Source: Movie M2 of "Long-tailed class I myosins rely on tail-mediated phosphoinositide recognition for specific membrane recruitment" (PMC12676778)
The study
Class I myosins are motor proteins that can bind both actin and membrane lipids. The authors compare the lipid and cytoskeleton binding of three long-tailed isoforms (myosin-1B, -1C and -1D) in the test tube, and film where myosin-1C and myosin-1D go in living cells during endocytosis and mitosis.

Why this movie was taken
It is the untreated case (labelled Control) for phagocytosis; a separate movie shows cells given a PI3-kinase inhibitor. Dictyostelium AX2 cells were starved for 2 hours, then heat-killed yeast particles were added. Four panels side by side show different cells, each with one fluorescent marker, all in green. From left to right: myosin-1C, myosin-1D (both YFP fusions), F-actin (labelled Actin; probe not specified), and CRAC-PH, a reporter for the lipids PI(3,4)P2 and PI(3,4,5)P3. Confocal time-lapse; the printed clock (min:sec) runs from 00:00 to 01:30. Scale bar 5 µm.

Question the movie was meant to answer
Where is each marker, and for how long, while a cell takes up a yeast particle, and how do the four compare?

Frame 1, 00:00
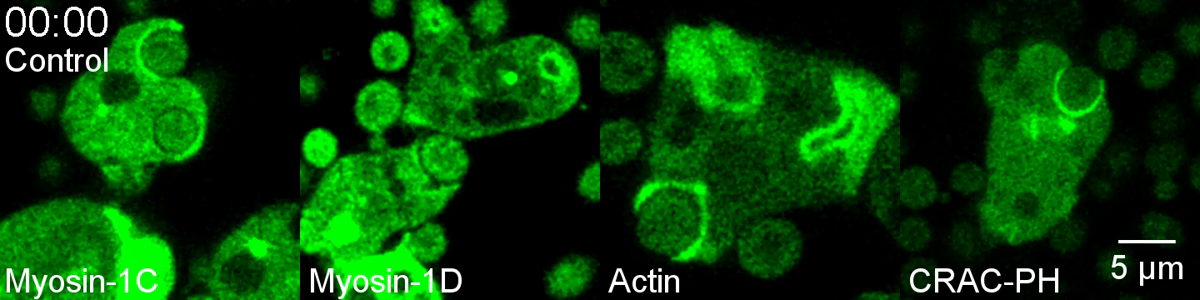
Dictyostelium feeds by phagocytosis: its plasma membrane binds a particle, and branched actin polymerization pushes a cup around it until the rim seals. PI3-kinases make PIP3 in the cup membrane, which CRAC-PH reports along with PI(3,4)P2. Class I myosins bind both membrane and actin, so they could link the two and help shape the cup. The movie asks when myosin-1C and myosin-1D join and leave, relative to actin and these lipids. Each marker is in a different cell, so timing must be judged from each cup's own stage.

Several cups are already under way. Myosin-1C lines a deep cup around one yeast and marks the outward side of a second, more enclosed one. Actin hugs another yeast and is thickest toward the cup's edges, where the rim is probably advancing; the same cell has an actin-rich fold, perhaps a macropinocytic cup or ruffle, and an actin-lined ring at the opposite corner. CRAC-PH forms a thin arc along the membrane facing its yeast and two patches just inside the cell, so the lipids are local and may also lie on membrane already taken in. Myosin-1D rings a small internal compartment, possibly an endosome, but is only weakly enriched around the yeast at the lower cell's tip. Free yeast glow too, so only signal at their border counts. The saturated mass beside one myosin-1C cell is probably a strongly expressing neighbour.

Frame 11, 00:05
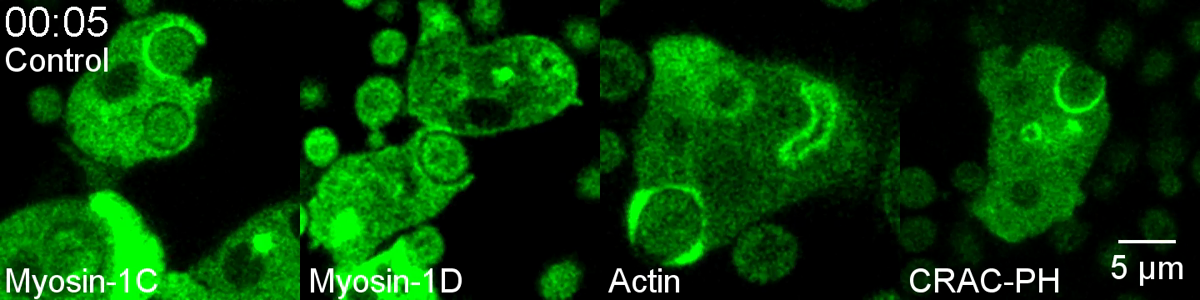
The cups keep advancing while completed ones shed their coats. Around the actin cell's yeast, F-actin thins over the base and thickens into wedges at the two edges, as expected if polymerization is concentrated at a moving rim. Myosin-1C likewise reaches further over its upper yeast as the lip extends, but fades from the outer side of the more enclosed yeast, probably because that cup has closed. Myosin-1D now outlines the cup around the lower cell's yeast, so it does join phagocytic cups.

The actin-rich fold loses its surrounding cortical haze and becomes a narrow, double-walled loop set back from the cell edge, its coat dimming. It could be a macropinosome sealing or a deep fold of the surface, because one plane cannot prove closure. Myosin-1D's internal ring also shrinks and largely disappears within five seconds, fitting a newly formed macropinosome better than a stable endosome, unless it left the plane. CRAC-PH persists along its cup, and one of its two inner patches resolves as a small ring while the other stays compact, so the lipids may outlast internalization.

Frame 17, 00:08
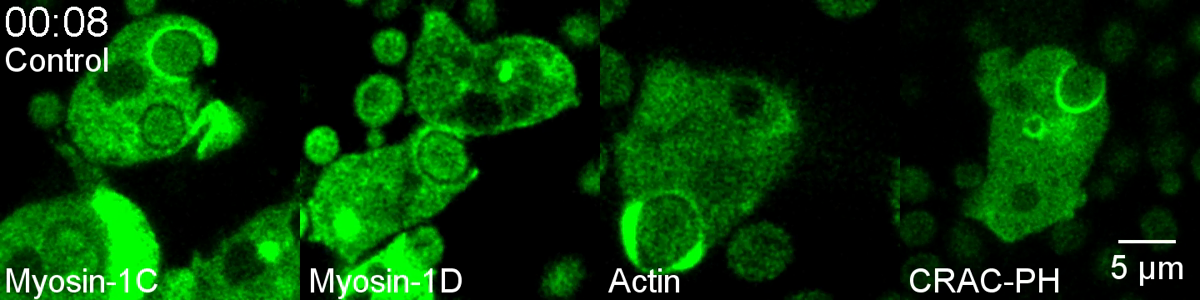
A neighbouring cell comes into view against the myosin-1C cell, beside its more enclosed yeast. A small loop appears there at about 00:06, a dark gap separates most of it from the first cell's margin, and within two seconds it is a bright fan touching that margin only at a narrow contact. It fills in almost at once instead of growing outward, so it is probably another cell's edge entering the plane and not a new protrusion of the first cell. The enclosed yeast's own border stays dim, so myosin-1C has left the older phagosome while the open cup keeps its lining.

In the actin cell, the fold's two walls merge, its lumen disappears and its coat fades as the cell margin draws inward. That weakens the macropinosome reading: a sealed vesicle should tend to round up, so this may be a collapsing fold, or one leaving the focal plane. The dark vacuole appearing beside it is separate, since both are visible together. Meanwhile, actin at the yeast thickens further in its edge wedges, so assembly is local.

Myosin-1D stays around its yeast. CRAC-PH keeps its cup arc and its small internal ring, while the second inner patch disperses.

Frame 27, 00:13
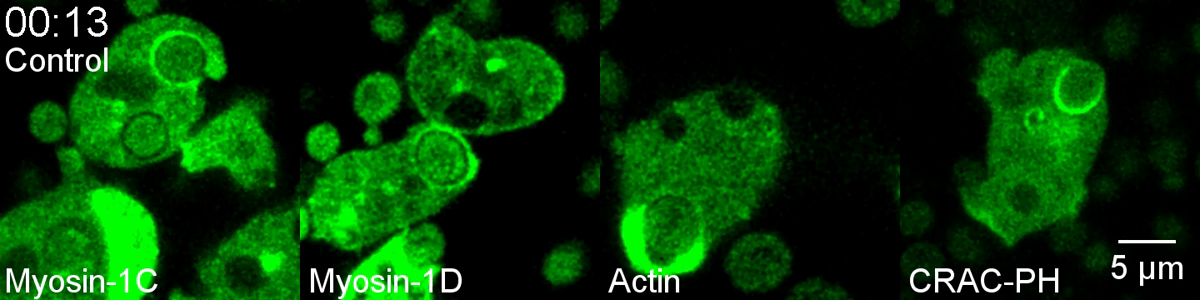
The actin cell is closing its cup from the rim. F-actin weakens along the inner, cell-body side of the yeast while the two edge wedges enlarge and approach each other around its outer end. The yeast's outline narrows, so the converging rim may be squeezing it, though it could also be tilting. In the lower myosin-1D cell, the flap beside the yeast joins the cell outline by about eleven seconds, and myosin-1D strengthens along this outer margin to nearly twice the cytoplasmic level, placing it at a late, probably closing, cup.

The neighbour beside the older myosin-1C phagosome broadens, dims and shows a dark organelle-like interior, so more of its cell body has entered the plane; myosin-1C is concentrated at its narrow contact end. The older phagosome still lacks myosin-1C, while the upper cup retains it. CRAC-PH stays along its cup, and its internal ring persists, although it looks incomplete in some frames.

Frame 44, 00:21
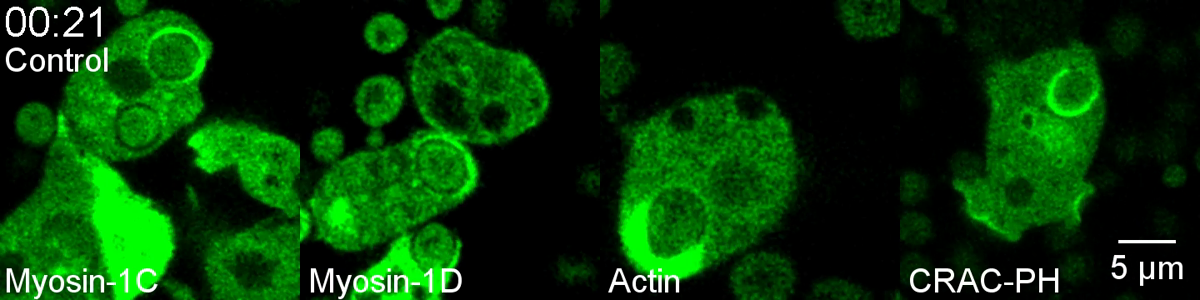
The myosin-1C cell is bringing the lips of its upper cup together. The overhanging lip and the lower lip, both coated on their inner faces, meet at about 20-21 seconds, and the overhang flattens into the cell outline; this may be sealing, though one plane cannot show whether the whole mouth is shut. Myosin-1C stays strongest on the side where the lips met. Myosin-1D in the lower cell shows the same bias, with its outer margin still bright as the inner border weakens; it also now outlines a yeast beside the strongly labelled cell below. In the actin cell, the wedges form a thick cap over the outer side while the inner border is nearly bare. These patterns fit coats lost first from the base and last near the closure site. That yeast looks round again, so lasting squeezing is unlikely.

The neighbour keeps myosin-1C on its two-horned end as a gap opens from the adjacent cell, so sustained contact is not needed; this end may be an empty cup or a retracting edge.

CRAC-PH still lines its cup and strengthens on protrusions at the opposite end. Its internal ring persists until about 20 seconds, then dims around a smaller lumen.

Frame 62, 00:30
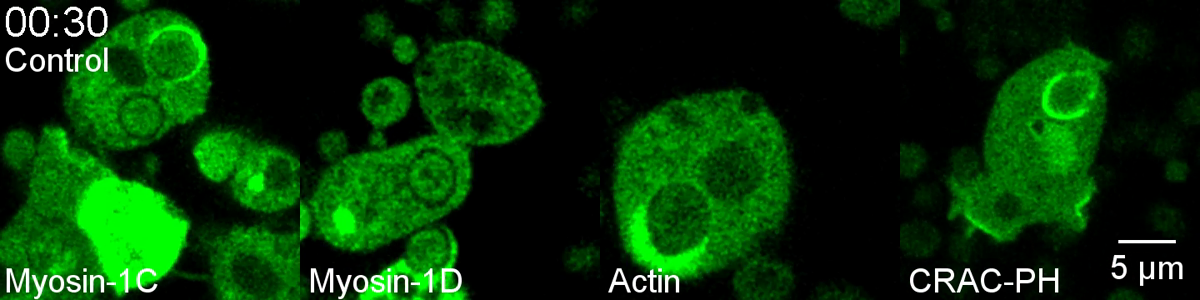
The myosin-1C cup that looked closed opens again in this plane before it shuts. From about 23 to 28 seconds a gap parts the coat where the lips had met, and signal there falls to about the cytoplasmic level or below at a thin or notched cell edge. The two coat ends then draw together and join at about 29 seconds. The first contact therefore probably did not seal the mouth, although a tilting cup could also bring a gap into the plane; 00:29 is the safer time for apparent closure. Myosin-1C stays strong on both ends throughout.

The other cups move toward uncoating. In the lower myosin-1D cell, the outer margin fades from about 23 seconds and approaches the cytoplasmic level by 30, leaving the yeast inside a dark border set back from the cell edge. This fits a sealed phagosome shedding myosin-1D. The actin cap thins into a crescent, probably because disassembly now outpaces polymerization.

CRAC-PH now traces most of its yeast's outline as the cell extends past it. The small ring-shaped compartment is still recognizable, and the opposite protrusions keep their signal.

The myosin-1C neighbour's horns lose their enrichment and smooth into a lobe, favouring retraction or an abandoned cup. A bright internal spot appears by 26 seconds beside a dark organelle; it may be a membrane compartment, or have entered the plane.

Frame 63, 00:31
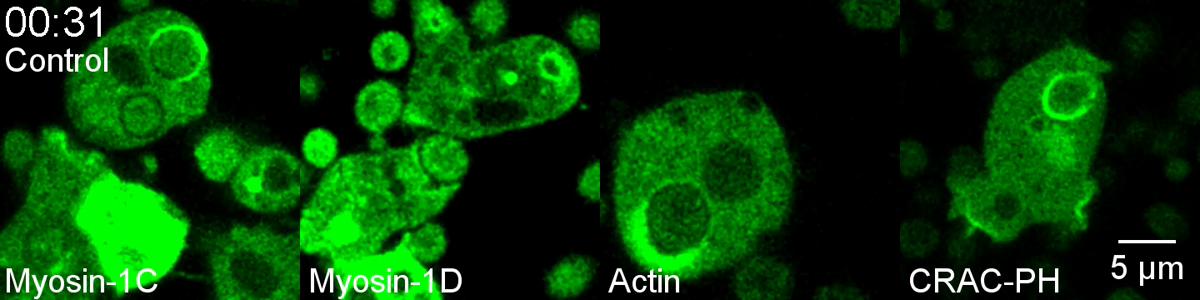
The myosin-1D cells did not reverse phagocytosis in one second; their sequence has almost certainly restarted from its beginning. The sealed yeast is again at the lower cell's tip in an open pocket. The upper cell regains its small myosin-1D-ringed compartment, as at clock 00:00, and the strongly labelled cell below has only a short projection against a yeast it had largely wrapped at 00:30. Cells and free yeast all brighten together, consistent with bleaching being reset, so this is not new myosin-1D recruitment. From here the clock no longer gives elapsed time for this marker: its record covers about 30 seconds, long enough to show loss from the one phagosome but not any later return.

The other cells hardly change. Myosin-1C still marks the outer side of its upper phagosome, F-actin remains as a crescent on the outer side of its yeast, and CRAC-PH still surrounds most of its yeast and marks the protrusions at the opposite end of the cell. Their coats are turning over more slowly than one second can resolve.

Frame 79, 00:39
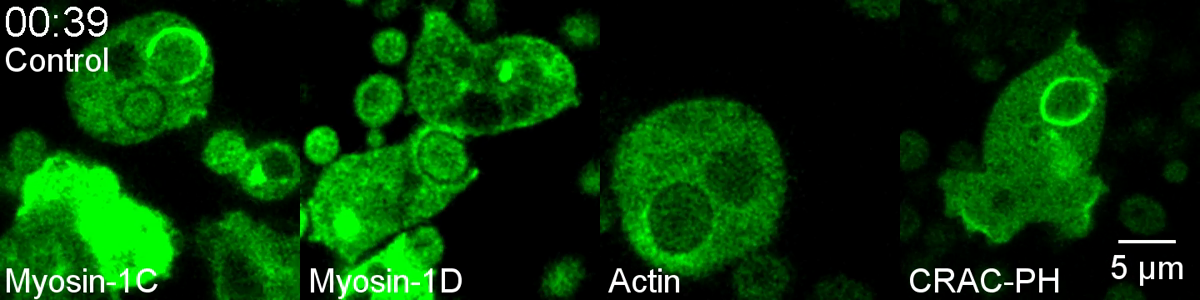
The actin cell is clearing F-actin from its phagosome: the outer crescent is still distinct at 36 seconds, shrinks steadily, and only a faint rim remains by 00:39. Net disassembly of the cap seen at 00:21 therefore takes roughly 15-18 seconds, probably leaving the yeast free to move inward. Myosin-1C behaves differently in its own cell. It still marks its upper phagosome about 10 seconds after the gap in its coat closed at 00:29, and its arc now reaches further over the top toward the cell-body side, by renewed binding or by the phagosome turning in the plane.

CRAC-PH still surrounds almost the whole yeast, so these lipids remain on the uptake membrane, although closure here is unproven. Its small internal ring has faded to a faintly edged dark lumen, and the protrusions opposite weaken somewhat.

The strongly expressing myosin-1C neighbour spreads a lobe across the dimmer cell's margin from about 35 seconds; this is probably cell overlap, not recruitment. Myosin-1D repeats its opening events, with the ring vanishing and the cup becoming outlined again, supporting a restarted sequence.

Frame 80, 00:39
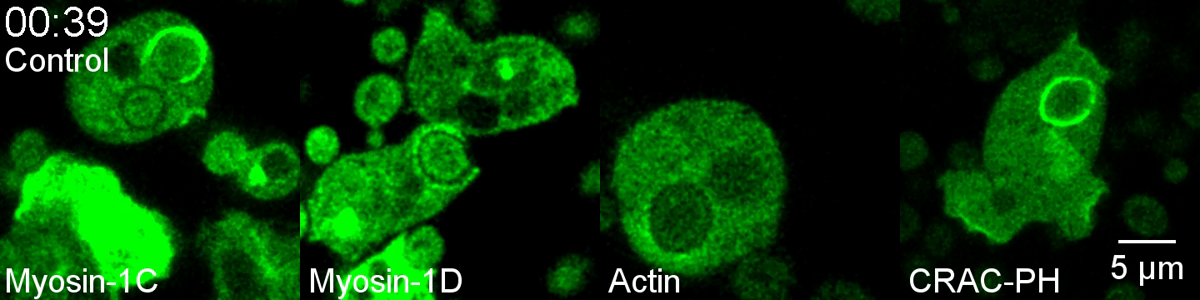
The uptake cups hardly change in under a second. Myosin-1C still marks the outer side of its upper phagosome while the older one stays bare, F-actin remains only as a faint trace on one side of its yeast, and CRAC-PH still surrounds its yeast. This agrees with coats that change over seconds.

The myosin-1D cells are about eight seconds into their repeated sequence. The lower cell's flap still stands free of the yeast's outer face, with myosin-1D along it and the inner cup border, so the motor is present before the cup appears closed.

In the upper cell, the dark vacuole becomes more sharply outlined close to the plasma membrane, and a nearby bright body changes from a rod to a teardrop. The vacuole could be an endosome or a contractile vacuole bladder. Its border lacks a continuous myosin-1D coat, unlike the cup. These small changes could also come from organelles shifting through the plane, so they do not demonstrate filling, fusion or recruitment.

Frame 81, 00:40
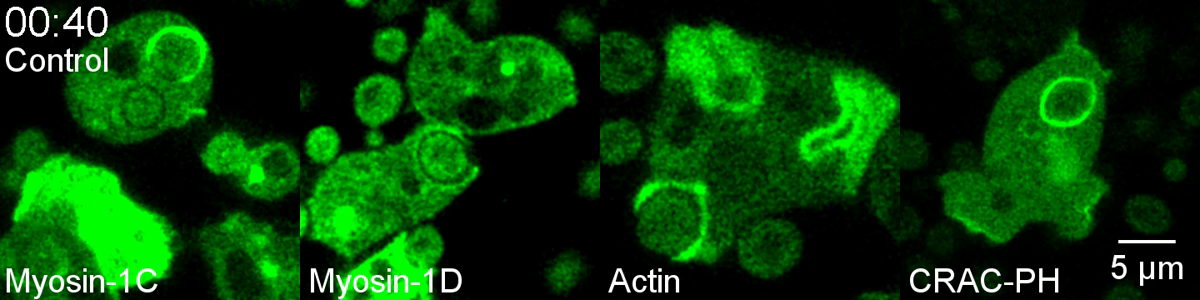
The actin cell did not rebuild its cortex in one second; like myosin-1D's, its sequence has almost certainly restarted. The yeast bared of F-actin at 00:39 is back in an open cup with bright edge wedges, the double-walled fold has returned, and the rounded cell is angular again, all as at clock 00:00. The actin record therefore spans about 40 seconds, from open cup to uncoated phagosome, and cannot show any later actin return.

Seeing its start and end side by side shows how far the cell changed: cup, fold and a ring-like actin structure at the opposite corner had all gone, and the cytoplasm had become brighter. Bleaching would dim it, so probe released by disassembling filaments probably added to the cytoplasmic pool, although a rounder, thicker cell could contribute.

Myosin-1C still marks its upper phagosome about 11 seconds after the gap in its coat closed, and CRAC-PH still encircles its yeast. Myosin-1D remains in its repeated opening stage.

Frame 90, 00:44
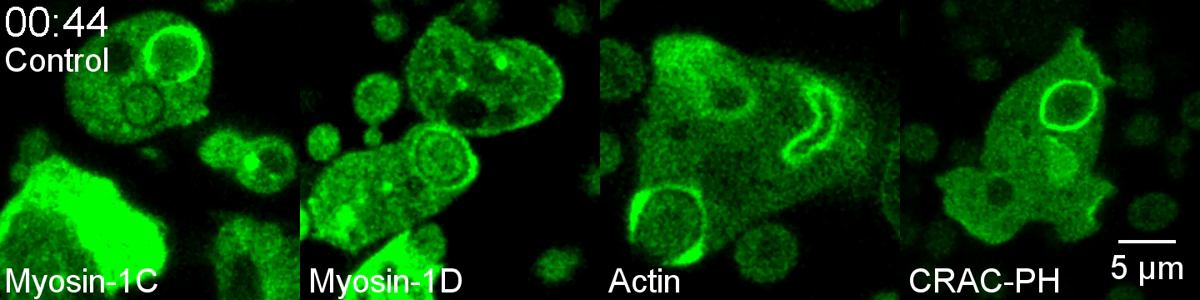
Myosin-1C is not simply leaving its upper phagosome. About 15 seconds after the gap in its coat closed, its arc extends down the cell-body side and forms a nearly complete ring, while the older phagosome stays bare. This weakens my idea that its coat is lost first from the base and last near closure. Myosin-1C may be binding again around the vacuole, although a turning phagosome could also bring coated membrane into the plane.

CRAC-PH still encircles its yeast. Of the two opposite protrusions, one loses most of its edge signal while the other keeps a lined edge about one and a half times as bright as cytoplasm, so the lipids are controlled separately in each membrane domain. A faintly labelled round body sharpens below the yeast; its identity is unclear.

The actin replay clarifies the fold: the haze of cortical F-actin beyond it clears within about two to three seconds, whereas both walls keep their coat and a lumen opens between them. F-actin is therefore selectively maintained along the fold membrane. Myosin-1D repeats its flap joining the cell outline.

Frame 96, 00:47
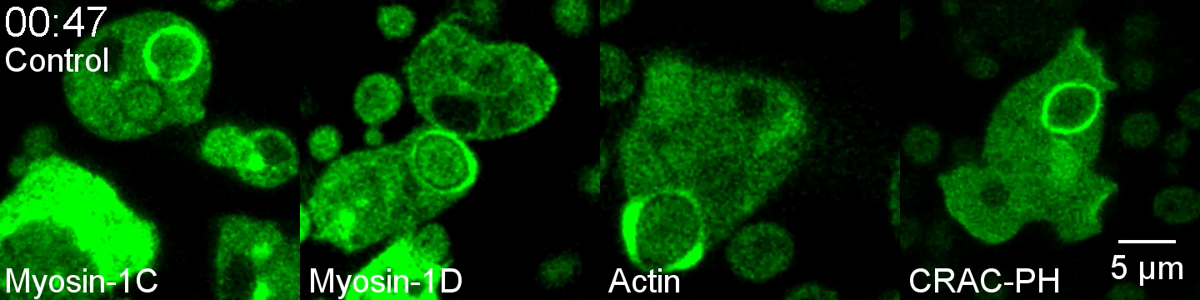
The actin replay resolves how two F-actin structures are lost. The coat around the small round compartment on the opposite side of the cell breaks up within about a second. The fold keeps both walls and a visible lumen until about 00:45. Its walls then merge at 00:46, and the single band dims to a diffuse crescent by 00:47 as the nearby margin retracts. The lumen therefore disappears before most of the coat does, as expected for a flattening fold, though one drifting out of focus could look similar. F-actin's persistence on the fold, noted at 00:44, is thus brief. Meanwhile the phagocytic cup's wedges thicken, so loss at one site coincides with net assembly at another; whether they compete for the same actin cannot be told here.

Myosin-1C still nearly encircles its phagosome about 18 seconds after the gap in its coat closed, making a momentary turn through the plane less likely. CRAC-PH stays on its uptake membrane, while the round body below blurs. Myosin-1D replays strengthening at its cup's outer margin.

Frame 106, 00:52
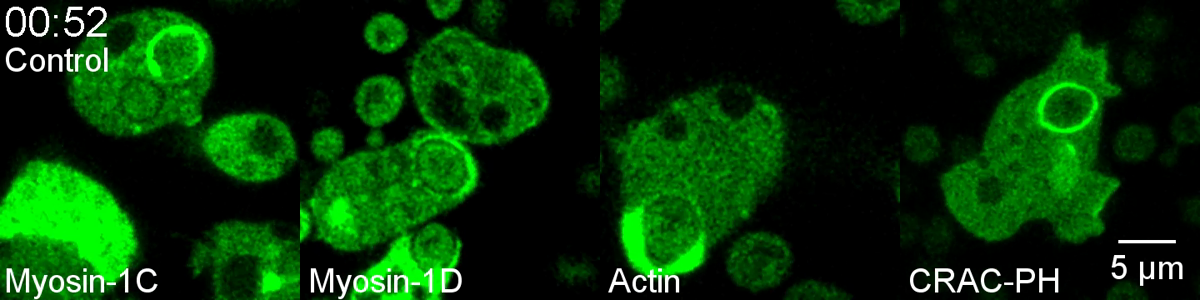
The myosin-1C phagosome now carries an uneven coat. About 23 seconds after the gap in its coat closed, the arc stays thick on its cell-body side while the lower part of its outer side thins, reversing the earlier bias. The thickest coat therefore need not mark the closure site; local exchange of myosin-1C or a turning phagosome would both explain the shift, and this alone does not show uncoating. In myosin-1C's small neighbour, the internal spot dims over about two seconds, and at 00:52 the two-lobed outline changes to a smooth oval within one frame; such a jump suggests a changed optical section.

In the actin replay, the fold's last diffuse crescent disappears by about 00:49-00:50 and the cell rounds, while F-actin stays concentrated in the cup's enlarging wedges. Assembly is therefore sustained at the cup as this cortical structure disappears.

CRAC-PH still encircles its yeast, and the body below now looks elongated, so it may be a folded or tubular membrane. Myosin-1D again strengthens at its closing outer margin and outlines the lower cell's yeast, repeating earlier events.

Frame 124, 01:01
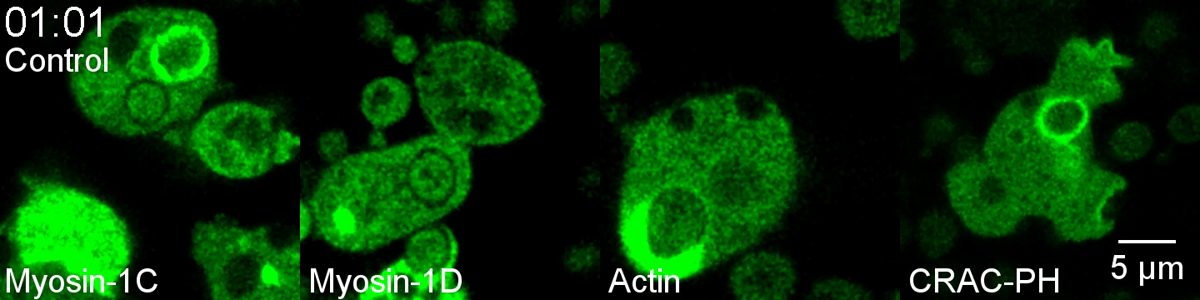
Myosin-1C is staying on its phagosome and thickening there. About 32 seconds after the gap in its coat closed, the outer side that had thinned is thick again and the coat nearly encircles the yeast, covering more area than at 00:52. Renewed binding, or a phagosome turning or shifting in the plane, could explain it. The older phagosome remains bare, so the same cell treats the two vacuoles differently.

CRAC-PH still encircles its yeast, but by 01:00-01:01 the ring is smaller, rounder and thicker, probably because the plane cuts nearer the vacuole's end or the oval yeast has turned. The elongated body below fades into the cytoplasm. Meanwhile the cell's lower protrusion keeps a concave, CRAC-PH-lined edge without a visible yeast, perhaps a nascent macropinocytic cup.

The strongly expressing myosin-1C neighbour withdraws, leaving a faint wisp that may be a retraction fibre; its saturation hides any cortical enrichment. Myosin-1D replays its loss from the sealed yeast, and actin its outer cap.

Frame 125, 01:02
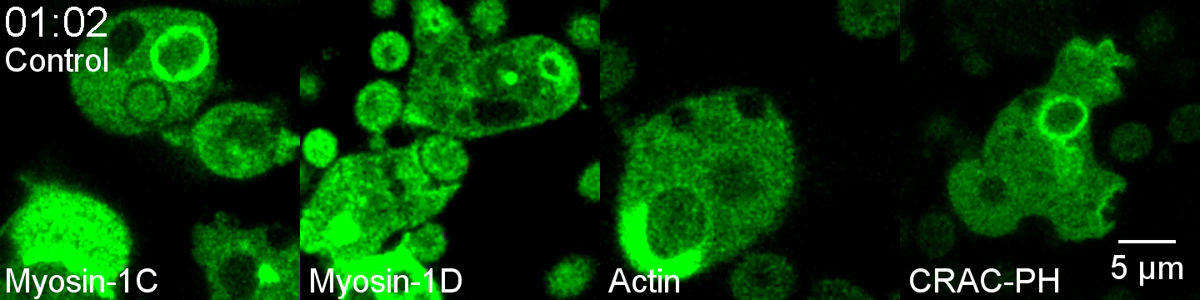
The myosin-1D cells have returned to their starting state for a second time, 31 seconds after the first, so this is another restart of the sequence and not renewed recruitment. The lower cell's enclosed, uncoated yeast is back in an open pocket, and the upper cell regains its myosin-1D-ringed compartment.

Seen side by side, start and end show that cytoplasm and free yeast both dim over the record, which fits bleaching. Bleaching alone would not erase the contrast between a coat and its own cytoplasm, so loss of myosin-1D from the sealed phagosome remains the better reading. The strongly labelled cell went from a short projection to a thin arm around its yeast within one record, so extension there is fast. The lower cell's saturated body is present at both ends, so it is not a transient uptake coat.

Myosin-1C still coats its phagosome about 33 seconds after the gap in its coat closed, CRAC-PH still encircles its yeast, and actin is replaying its outer cap.

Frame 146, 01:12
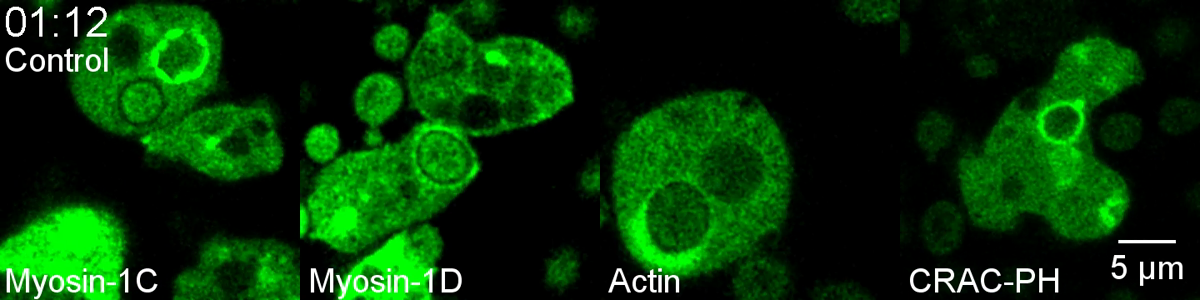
The CRAC-PH cell folds in the concave membrane at its lower protrusion, supporting the macropinocytic-cup guess from 01:01. From about 01:03 a fold divides the lined pocket, the lips come together by 01:05-01:06, a small looped compartment is visible by 01:06-01:07, and by 01:10-01:12 compact bright patches lie just inside a smooth margin. No yeast is visible there, so PI3-kinase lipids also mark particle-free cups; one plane cannot prove sealing. The upper protrusion loses its jagged edge, while the phagocytic ring persists.

Myosin-1C still coats its phagosome about 43 seconds after the gap in its coat closed. The coat was fullest around 01:07; the ring is now patchier and its outline angular. It has thinned and refilled before, so this need not be uncoating yet. The small neighbour reaches toward this cell and gains a myosin-1C spot at its leading tip by 01:11.

The actin replay thins its cap again as two vacuoles at the opposite margin shrink, perhaps contractile vacuole bladders emptying. Myosin-1D again repeats flap closure.

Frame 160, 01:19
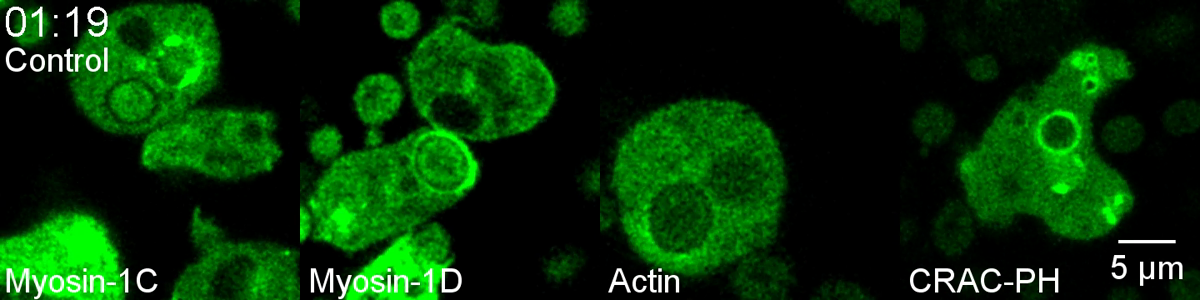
The myosin-1C coat on the phagosome breaks up. From about 01:13-01:15 the ring separates into pieces while the yeast's outline is still nearly full-sized, so myosin-1C is probably detaching patch by patch. By 01:19, about 50 seconds after the gap in its coat closed, an outer arc and a few spots remain, but the yeast's cross-section is also becoming smaller and filling with signal. The vacuole is therefore probably tilting or leaving the plane as well, and from here missing coat cannot be equated with loss. The older phagosome stays bare. The small neighbour's tip spot is gone by 01:15, so that cortical recruitment lasted only seconds.

CRAC-PH instead keeps a complete, sharp ring around its yeast. In the upper protrusion, small lined compartments appear by about 01:14 and resolve as two or more rings by 01:17, probably macropinosomes or cross-sections of small cups. A bright spot below the yeast appears by 01:14, its origin unclear. PI3-kinase lipids thus mark several uptake-like membranes at once.

Actin replays its cap's loss, and myosin-1D its strengthening at the outer margin.

